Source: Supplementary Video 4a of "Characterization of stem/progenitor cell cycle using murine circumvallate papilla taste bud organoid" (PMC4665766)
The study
The authors grow three-dimensional organoids in Matrigel from the circumvallate papilla of the mouse tongue, with EGF, Noggin, R-spondin and Wnt3a in the medium, and use live imaging to study proliferation and cell cycle timing in them.

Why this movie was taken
It follows an organoid from a FUCCI2 transgenic mouse late in culture (about days 9-12); a separate movie covers days 3-6. Nuclei in G1/G0 show mCherry-hCdt1 (red); nuclei in S/G2/M show mVenus-hGem (green); both signals disappear between M and G1, and resting or differentiated cells keep red. The paper calls the protrusions of an organoid buddings and its rounded main part the sphere body. Single panel: 3D rendering of confocal z-stacks inside a grid box, one stack every 40 min; the printed clock runs from 0 to 62 h. Scale bar 50 µm. No treatment is described.

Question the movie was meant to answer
In a late-stage organoid, how many cells are in each cell cycle phase, where are they, and does this change over time?

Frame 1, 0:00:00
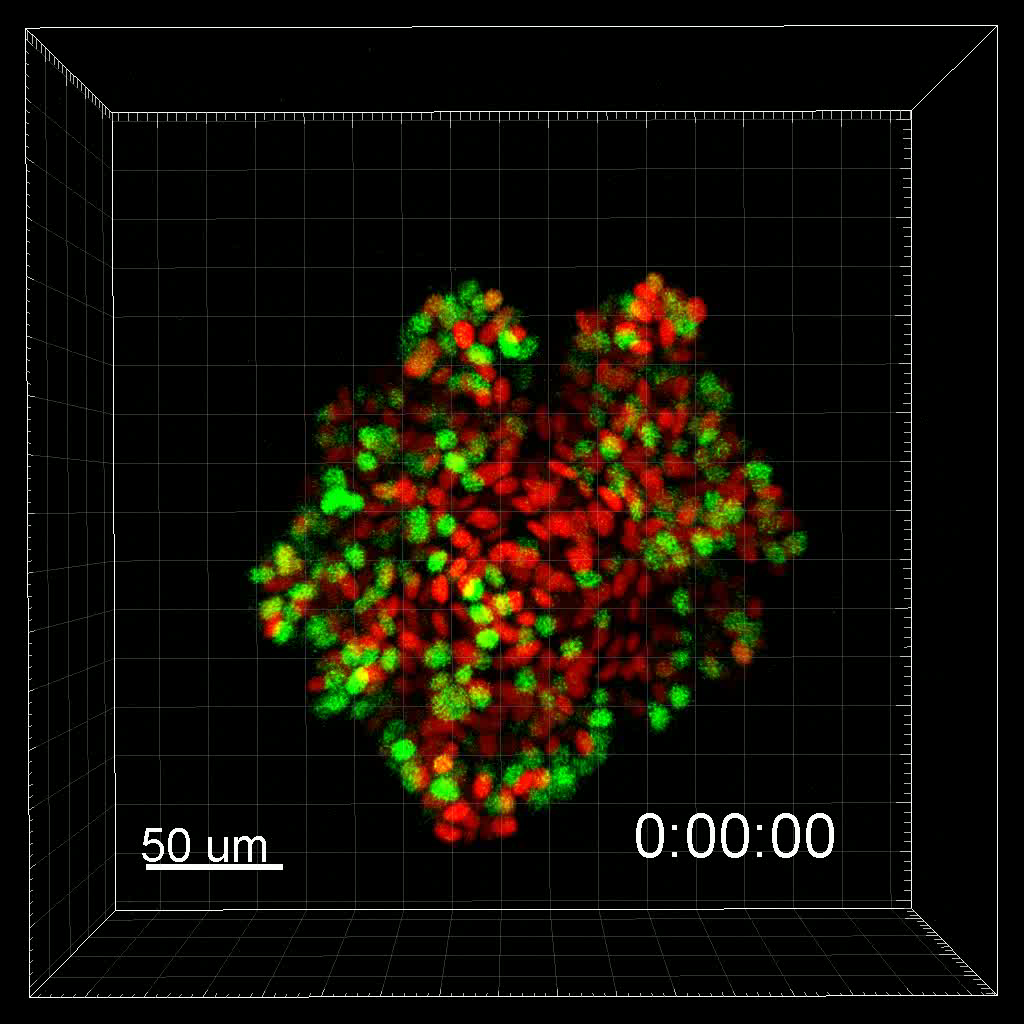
This organoid is a ball of lingual epithelium grown from taste stem/progenitor cells of the circumvallate papilla. Wnt3a and R-spondin sustain Wnt signalling, EGF drives division, Noggin blocks BMP's differentiation signals, and Matrigel stands in for the basement membrane. In the tongue, progenitors lie basally and their daughters leave the cycle as they differentiate.

FUCCI2 reads out the ubiquitin ligases that drive the cycle: SCF-Skp2 destroys hCdt1 once S phase starts, and APC/C destroys hGem from late mitosis through G1. hCdt1 alone therefore marks G1 or G0, hGem marks S/G2/M, and nuclei with both are probably crossing G1/S, unless they merely overlap in the projection. One frame cannot separate a cell pausing in G1 from one that has quit; the next 62 h can, by showing which nuclei switch to hGem.

At this late stage the organoid, about 200 µm across, is still proliferating, but unevenly. Cells with hGem are concentrated along the outer margin and in the buddings, mixed with hCdt1 neighbours, whereas the middle of the sphere body is mostly packed with hCdt1 nuclei, many of them elongated. This suggests cycling progenitors at the Matrigel-facing edge and resting or differentiating cells inside, although a patch of hGem nuclei also overlies the body, perhaps on its near surface.

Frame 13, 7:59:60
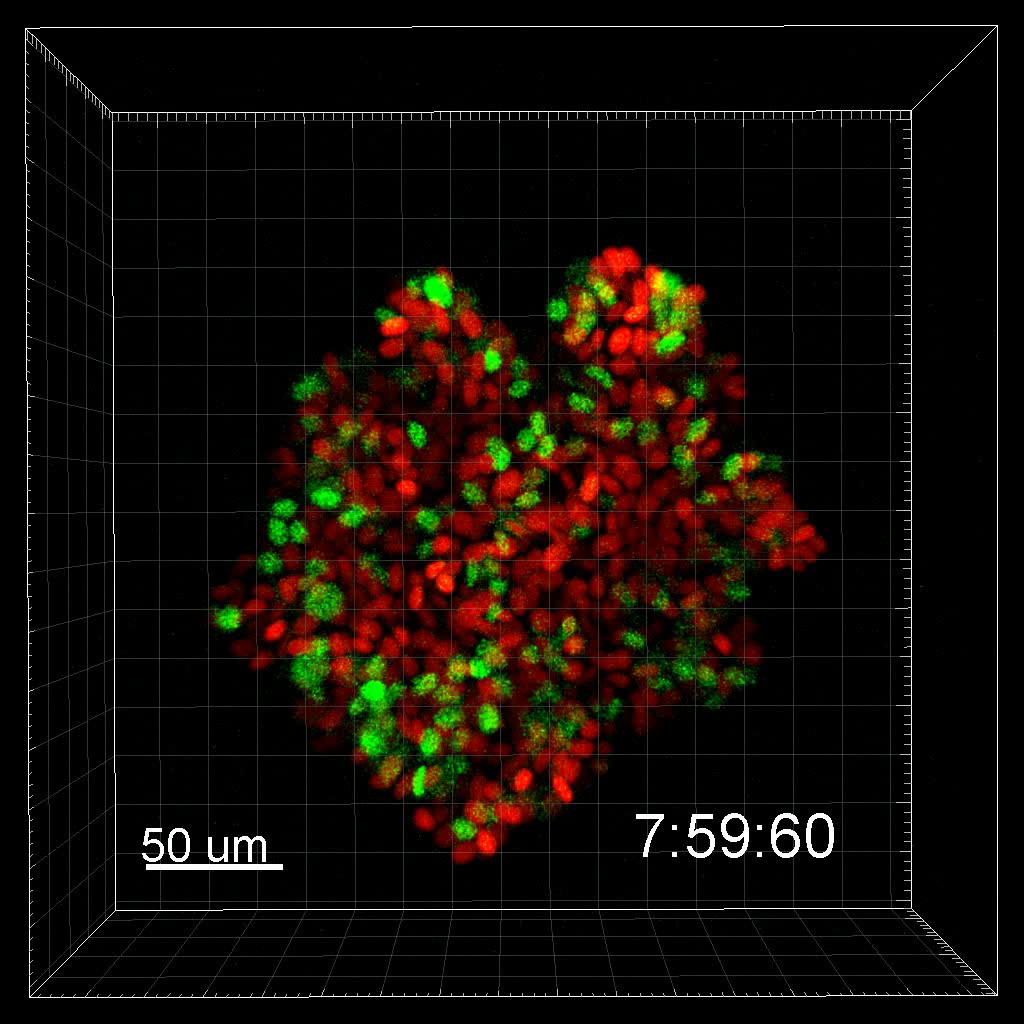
Many progenitors at the margin and in the buddings have moved from S/G2/M into G1 within 8 h. Nuclei with hGem made up almost 40% of those visible until about 5 h, then fell to about 29%. In the left flank and upper left budding, hGem brightened over the first 2-4 h, as expected when it accumulates through S and G2, then fell while hCdt1 nuclei became prominent there. The right-hand budding tip is now almost all hCdt1. The likely cause is mitosis, with APC/C destroying hGem and newborn G1 cells rebuilding hCdt1, though single divisions cannot be followed here. So many neighbours appear loosely in phase, perhaps through shared ancestry or a recent medium change. Stress-induced exit from G2 is possible, but the organoid has widened by about 10%, which favours growth.

Entry into S phase continues: double-positive nuclei appeared in the upper right budding. Over the mid-body the number of hGem nuclei hardly changed, so the contrast between edge and interior narrowed because the margin emptied, not because the interior began to cycle. Cells at the edge can therefore be in G1 without being at rest.

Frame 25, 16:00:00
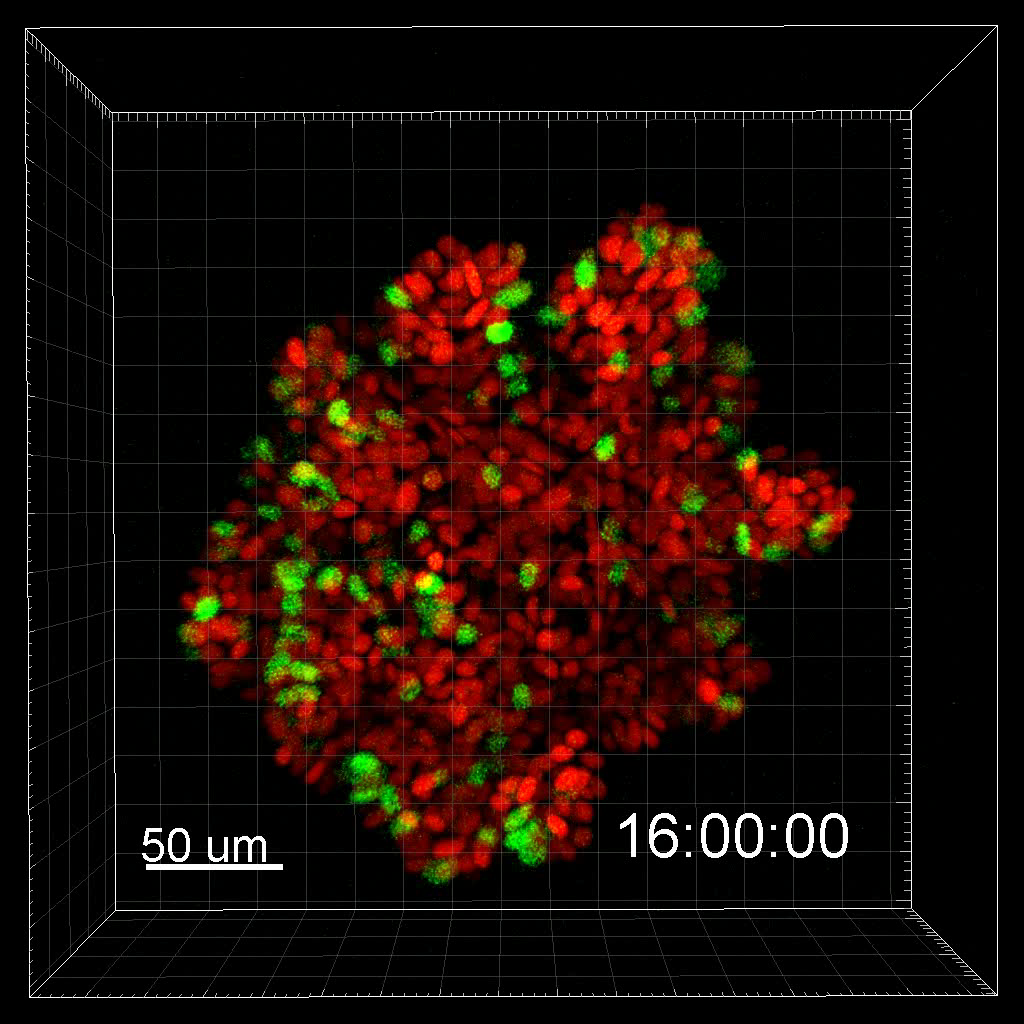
The organoid keeps growing while its mid-body leaves S/G2/M. The share of visible nuclei with hGem fell from about 29% to 19% by 12 h, then held there to 16 h. Over the mid-body, though, the loss was gradual and continued: about a third of the hGem nuclei had gone by 12 h and more than half by 16 h. Its lower and right sides emptied first, while a cluster left of centre lasted until about 14 h. The likely cause is that cells finished division and their daughters stayed in G1 or left the cycle, with S-phase entry too slow to replace them. Venus bleaching is a weaker explanation, because individual hGem nuclei remain bright and the total stopped falling after 12 h.

Cycling persists along the left flank, at the lower margin and in the buddings, where entry into S phase roughly balances exit. The right-hand budding, almost all hCdt1 at 8 h, now has hGem nuclei around its rim, so some of its cells were probably only passing through G1. Division probably feeds outgrowth: the organoid is about 10% wider again, the upper buddings have enlarged, and a new bulge is emerging on the upper left flank.

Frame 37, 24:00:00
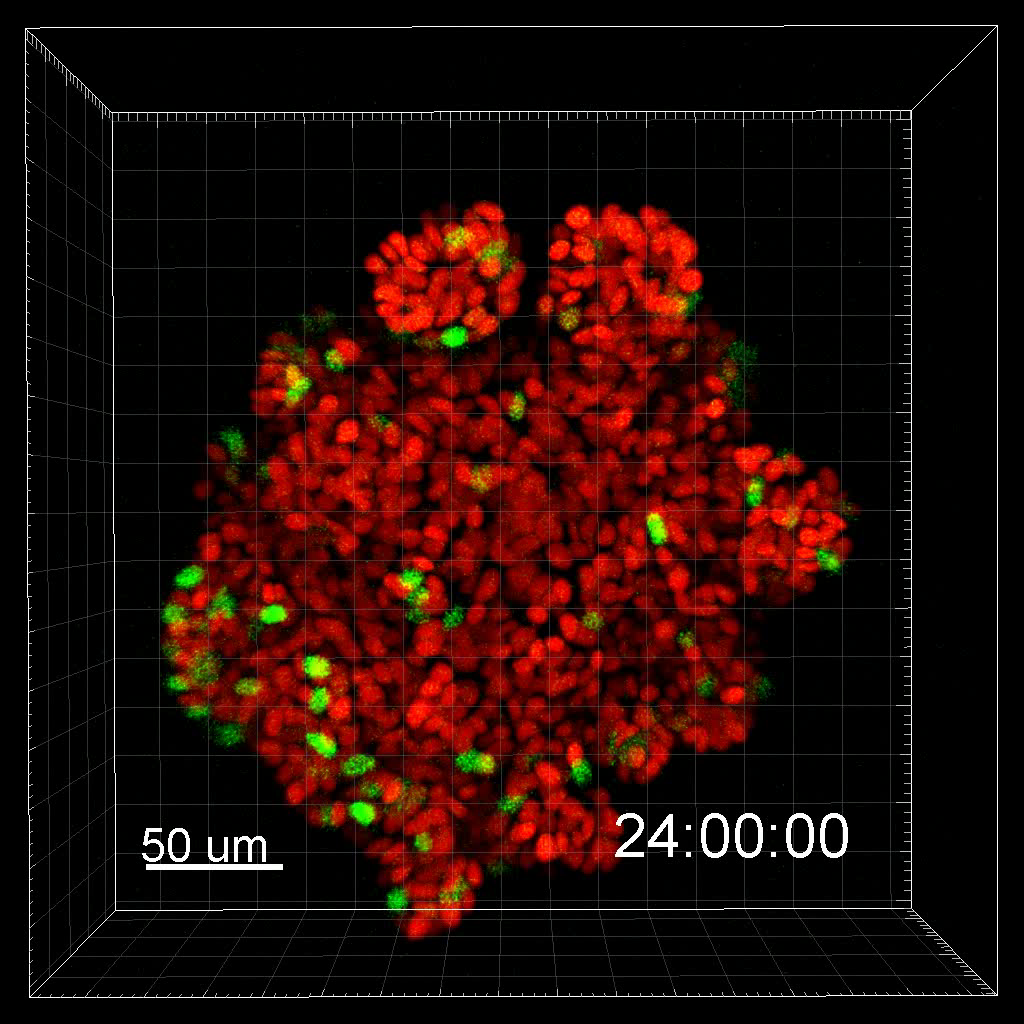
The pool of cells in S/G2/M keeps shrinking, to about a tenth of visible nuclei, and the upper buddings now share in this. Bright hGem nuclei were still present there at 17-21 h, but by about 23 h hCdt1 cells dominated. Two neighbouring hGem nuclei in the mid-body and a pair at the base of the upper right budding lost their signal within about 80 min. Another mid-body cell kept nuclear hGem from at least 17:20 to 22:00, as expected in S/G2, then turned large and diffuse and was gone by 23:20. That abrupt end fits nuclear envelope breakdown and APC/C-driven destruction at mitosis better than bleaching. hCdt1 has also brightened across the body, perhaps because cells dwell longer in G1 or enter G0.

The cells of the upper left budding are circling it together: hGem nuclei on its rim travel around it at roughly 20° per hour, and hCdt1 neighbours turn the same way. Similar rotation is known from mammary acini (PMC4686989). Both upper buddings have rounded up, with nuclei ringing a darker centre, possibly an early lumen or a nucleus-poor core. S/G2/M cells now cluster along the lower left flank and lower margin, where a new budding projects. The organoid has lengthened by about 9% but barely widened, so growth has become local.

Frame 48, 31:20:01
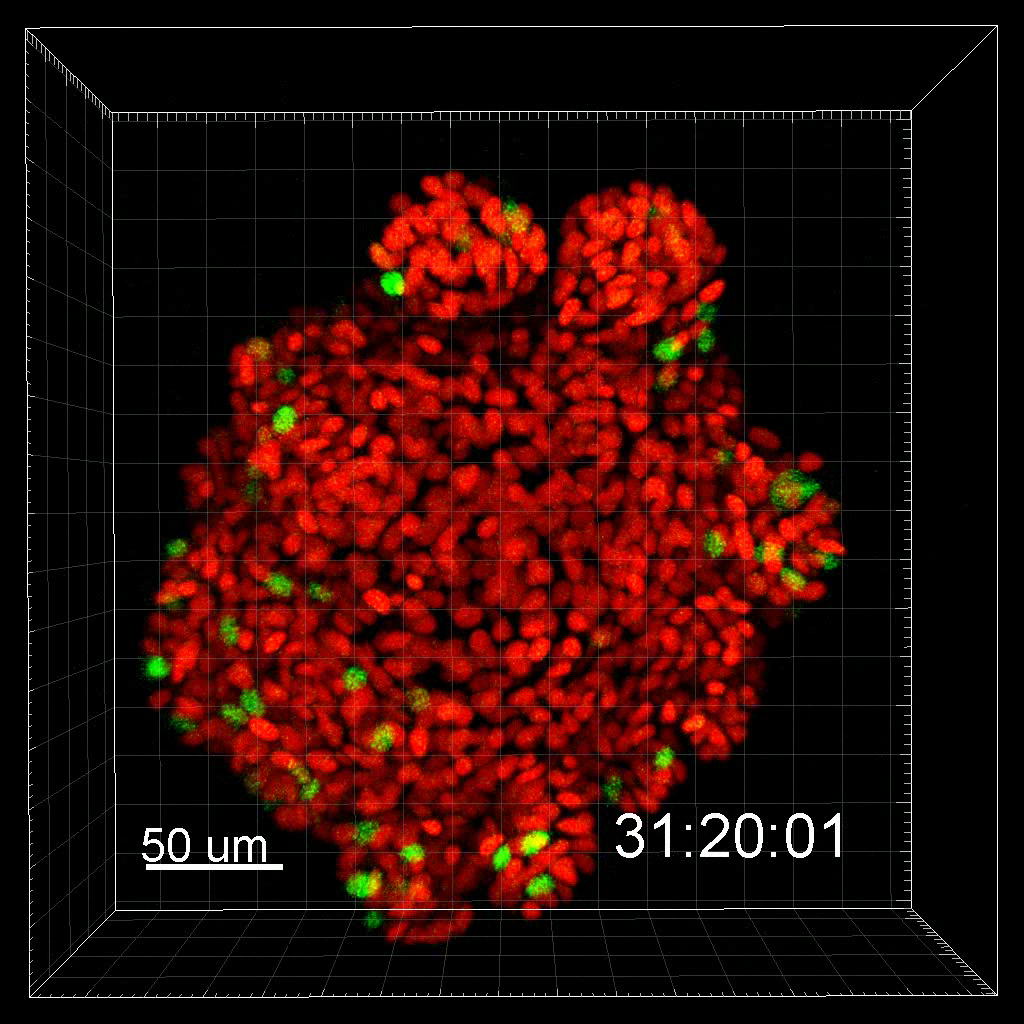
The sphere body has almost stopped sending cells into S phase, while the buddings and left flank keep cycling; S/G2/M cells are now about 8% of visible nuclei. Three hGem cells in the mid-body show how the pool empties: each signal stayed nuclear, then became larger, dim and diffuse (at about 26:40, 28:00 and 28:40) and was gone by the next view. That is the mitosis-like sequence again, although daughters cannot be identified. Few new hGem nuclei replaced them, suggesting most central cells now rest in G0 or a long G1.

The lower buddings filled with hGem nuclei around 30 h and some have since lost it, so entry into S remains active there. The upper left budding keeps rotating: one bright hGem nucleus can be followed from its outer tip at 26 h around the rim to its base by 31 h, about a third of a turn. The cell travelled, so this is not a series of different cells switching on in turn, and a cell in S/G2/M evidently stays part of the moving sheet. Nuclei now cover much of the upper buddings' dark centres, weakening the lumen suggestion.

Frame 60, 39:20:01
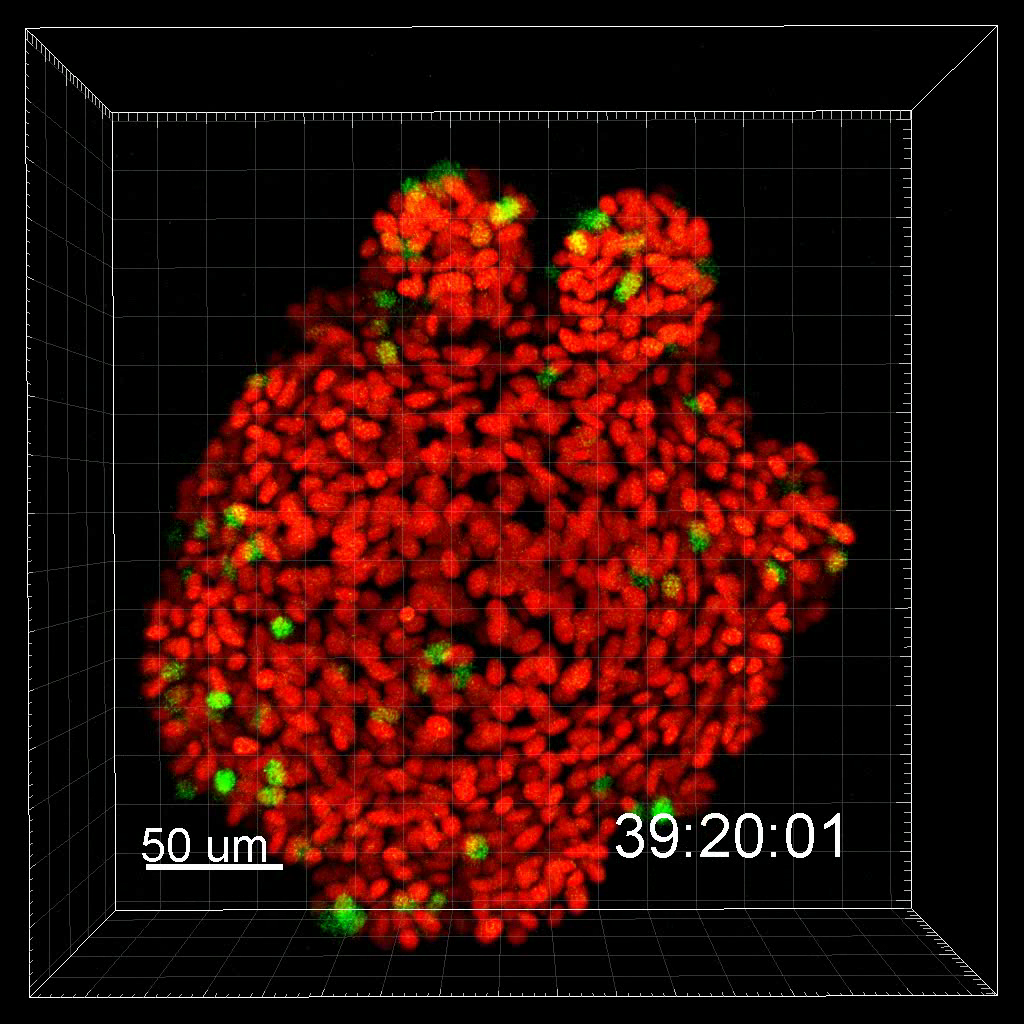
The organoid holds only a small cycling pool, which dipped from about 8% to 6% of visible nuclei near 35-37 h and then recovered as the active sites shifted. In the upper right budding, the few hGem cells on its outer side had gone by 36 h. Double-positive nuclei were faint among its hCdt1 cells by then and clear from 36:40, followed by hGem nuclei, so some cells in G1 have re-entered S phase. The right and lower buddings went the other way, losing most of their hGem nuclei by about 36 h. Single cells left the pool as before: at the base of the upper left budding near 32:00 and 35:20, and at the base of the right budding near 36:40, a bright hGem nucleus became large, dim and diffuse and was gone or nearly so by the next view, again consistent with mitosis.

A few cells in the mid-body, which had none with clear hGem at 31 h, are hGem-positive by 39 h, so it is not wholly withdrawn from the cycle, unless these cells moved in from the flank.

The organoid's outline grew by only about 6%, probably because few cells are dividing. The lower buddings have merged into a broad lobe and the upper left bulge has flattened, so not every bulge becomes a lasting budding; tissue rearrangement could explain both.

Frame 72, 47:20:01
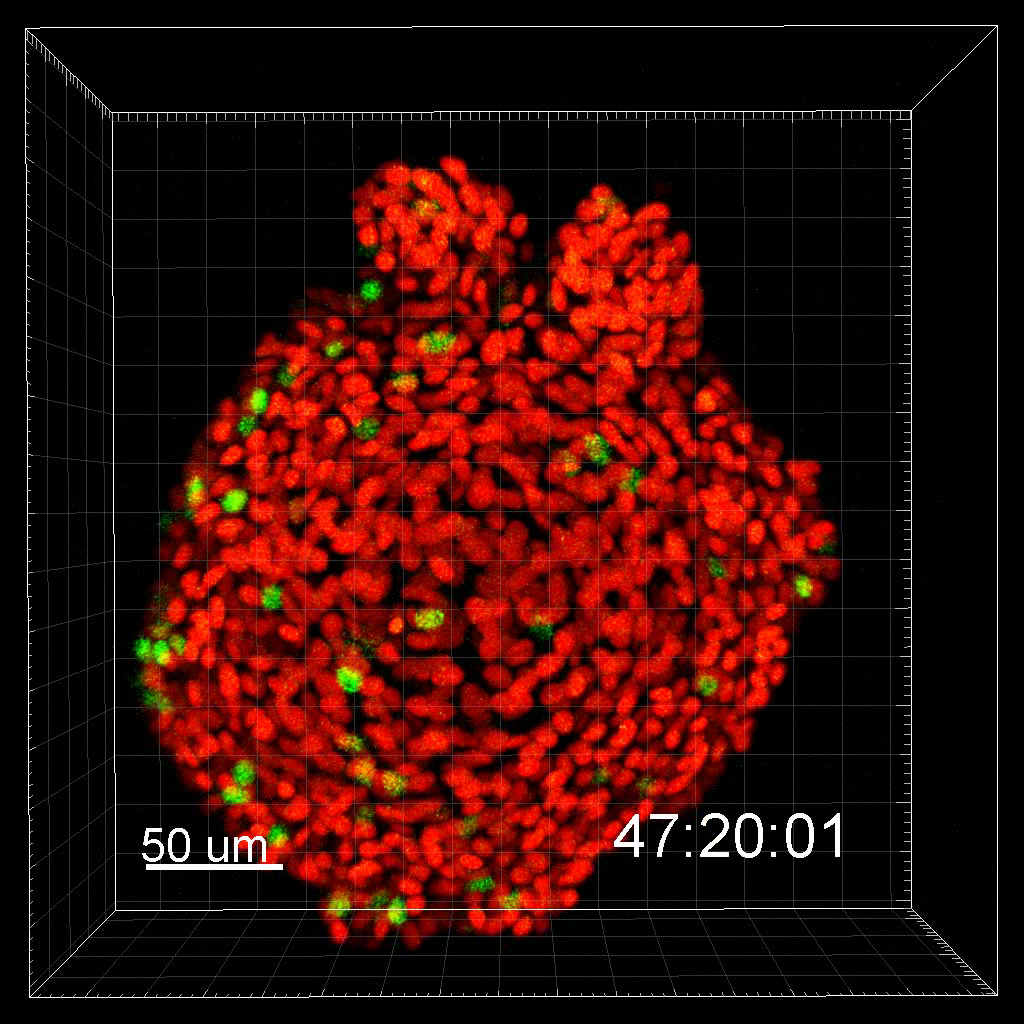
The upper buddings have finished another wave of S/G2/M while the body and left flank keep entering S phase. Both buddings carried bright hGem nuclei around their rims until about 42 h. Most then lost the signal, the last bright ones at about 45 h on the left and 46 h on the right, leaving mainly hCdt1 cells. Since the right budding re-entered S phase from about 36:40, this fits several hours in S/G2/M followed by division into G1, though the daughters are not resolved. Three body cells near the lower left flank support this: each was hGem-bright at 44:00, large and diffuse by 45:20 (one) or 46:00 (two), and gone by 46:40. Their near-simultaneous exit again suggests neighbours loosely in phase.

Meanwhile, double-positive then hGem-rich nuclei appeared below the buddings and persisted, so some body cells had only paused in G1. Central cells are therefore less uniformly resting than they seemed at 31 h. The left flank remains the most reliable cycling zone. Overall size barely changed, as expected with so few cells cycling.

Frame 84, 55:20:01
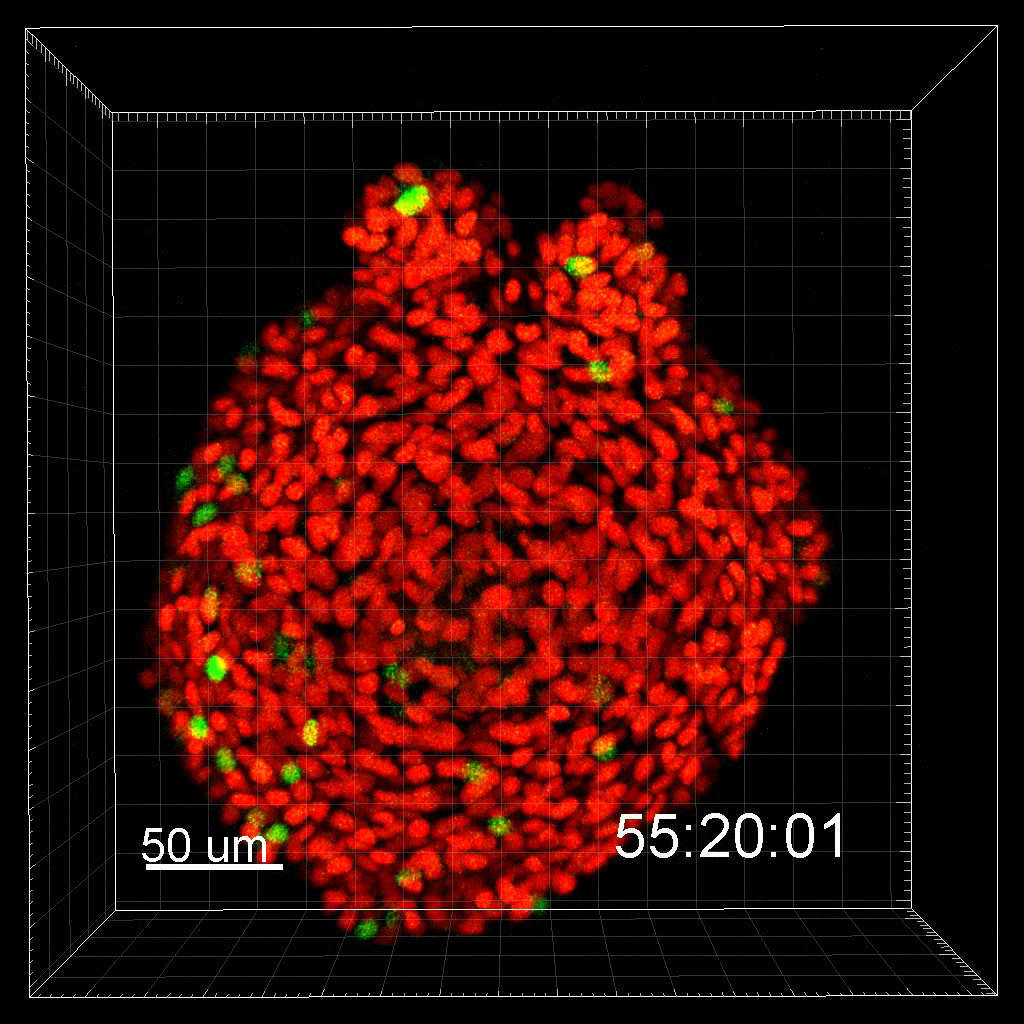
The upper body has emptied its S/G2/M pool largely through division, while single cells in the upper buddings re-enter S phase. Four hGem cells, in the mid-body, lower body, upper left shoulder and the cleft between the buddings, each turned large, dim and diffuse (at about 50:00, 52:40, 52:40 and 54:00) and were then gone or nearly so. That repeats the mitosis-like sequence seen earlier, though daughters remain unresolved. The cleft cell had carried nuclear hGem for at least 4 h beforehand.

Few cells replaced them, so by 54 h the upper body is almost uniformly hCdt1: the persistence below the buddings noted at 47 h was another transient wave. In the right budding, a cell at the tip gained hGem from about 48 h, was bright at 50-51 h and had lost it by 52 h, a visible S/G2/M phase of only about 4 h. Meanwhile, a cell at this budding's base shifted gradually from hCdt1 to hGem from about 50 h, as did one near the left budding's tip, as expected when SCF-Skp2 removes hCdt1 after S-phase entry.

The lower left flank still cycles. Overall size hardly changed, so these scattered divisions probably add little bulk.

